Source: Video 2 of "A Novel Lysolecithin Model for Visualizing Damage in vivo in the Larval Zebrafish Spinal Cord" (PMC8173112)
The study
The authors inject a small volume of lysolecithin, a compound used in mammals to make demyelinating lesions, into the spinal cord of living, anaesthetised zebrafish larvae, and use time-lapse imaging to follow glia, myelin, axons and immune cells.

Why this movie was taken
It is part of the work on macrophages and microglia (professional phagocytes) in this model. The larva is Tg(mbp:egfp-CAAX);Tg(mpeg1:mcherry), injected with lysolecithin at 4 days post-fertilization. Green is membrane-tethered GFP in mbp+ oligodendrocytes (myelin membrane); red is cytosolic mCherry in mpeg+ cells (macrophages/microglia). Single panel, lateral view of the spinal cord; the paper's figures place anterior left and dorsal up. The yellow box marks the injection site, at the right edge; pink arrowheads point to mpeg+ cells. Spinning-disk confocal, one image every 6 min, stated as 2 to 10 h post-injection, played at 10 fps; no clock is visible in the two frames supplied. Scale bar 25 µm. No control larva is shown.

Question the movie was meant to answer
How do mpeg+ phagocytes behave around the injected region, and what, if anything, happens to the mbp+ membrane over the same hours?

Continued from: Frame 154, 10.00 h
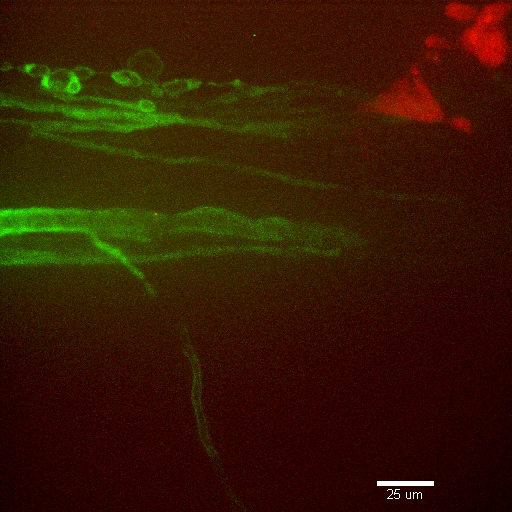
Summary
Oligodendrocytes insulate spinal axons with myelin, while macrophages and microglia survey damaged tissue. By 2.00 h after lysolecithin injection, dorsal mbp+ membrane was already faint and beaded near the site. mpeg+ cells gathered by 2.31 h, then exchanged rapidly. One travelled lesionward along the ventral tract (about 2.8 to 3.6 h), and others later crossed the dorsal sheaths in brief forays, twice bending sheaths that straightened by the next image (5.92 and 7.18 h). Their repeated reaching and retracting probably reflects actin-driven protrusion and actomyosin contraction, steered by damage signals.

Myelin damage also developed far from the site. A sheath beneath the uppermost dorsal strand became a clear hollow by about 2.3 h, and further swellings marked the strand by 4.09 h. The strand beaded by 4.6 h, then changed between rings, compact beads and larger hollows until 10.00 h. A ring formed on another sheath by about 8.1 h. Many neighbouring sheaths stayed continuous. The faint ventral continuation past the lesion disappeared by about 4 h, largely returned from 7.0 to 8.7 h and faded again, so focus explains much of its apparent loss.

Arrowhead images are held for three frames, so stated times are approximate; the 120 distinct images imply about 4 minutes each over 8 hours, or 6 as stated.

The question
The movie answers partly. Phagocyte behaviour is clear: mpeg+ cells gather at the lesion, change shape between images and make repeated visits to surviving myelin (2.31, 3.83, 5.92, 7.18 and 9.11 h). Some of this could be surveillance, because spinal microglia also patrol uninjured larval cords (PMC4553390). The mbp+ membrane swells and vesiculates over the same hours (2.3 to 10.00 h), but much of the near-lesion deficit predates the movie. Distant breakup began without visible mpeg+ contact, and rings survived later visits, so ongoing contact appears unnecessary. Clear GFP uptake was never seen: faint specks near the site were about as frequent outside mCherry+ cells as inside them, although small or quenched debris could be missed. Without a pre-injection view or control larva, lysolecithin cannot be separated from needle injury or light damage.

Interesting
1. A few dorsal sheaths swell and vesiculate, in sequence, while close neighbours persist. This could reflect axon injury or the vulnerability of one oligodendrocyte. In lysolecithin-treated mammalian tissue, swellings can grow, stay stable or shrink without obvious axon change (PMC7618902). The selectivity is fairly clear, its cause unknown. Label axons and single oligodendrocytes, image calcium, and compare vehicle-injected and uninjected larvae.

2. The probable oligodendrocyte body beside that strand changes from a narrow teardrop (2.00 and 4.09 h) to a rounded outline (9.11 and 10.00 h), while the ventral tract's outline becomes wavy by about 7 h. Both could indicate osmotic or calcium-driven swelling. Confidence is moderate for the outlines and low for the cause, because focus changes. Three-dimensional volume imaging with nuclear, death and calcium reporters would test this.

3. Dorsal sheaths bent around an mpeg+ cell at 5.92 h and again, elsewhere, at 7.18 h, and each time were straight in the next image. Phagocytes probably displace myelin elastically without removing it. Confidence is moderate: these were the only two large deformations, and both coincided with a cell. Most other crossings left sheaths unbent, probably because those cells passed beside rather than between them. Fast volumetric imaging with an axon label would test contact, and depleting macrophages would show whether bending, or vesicle persistence, depends on them.

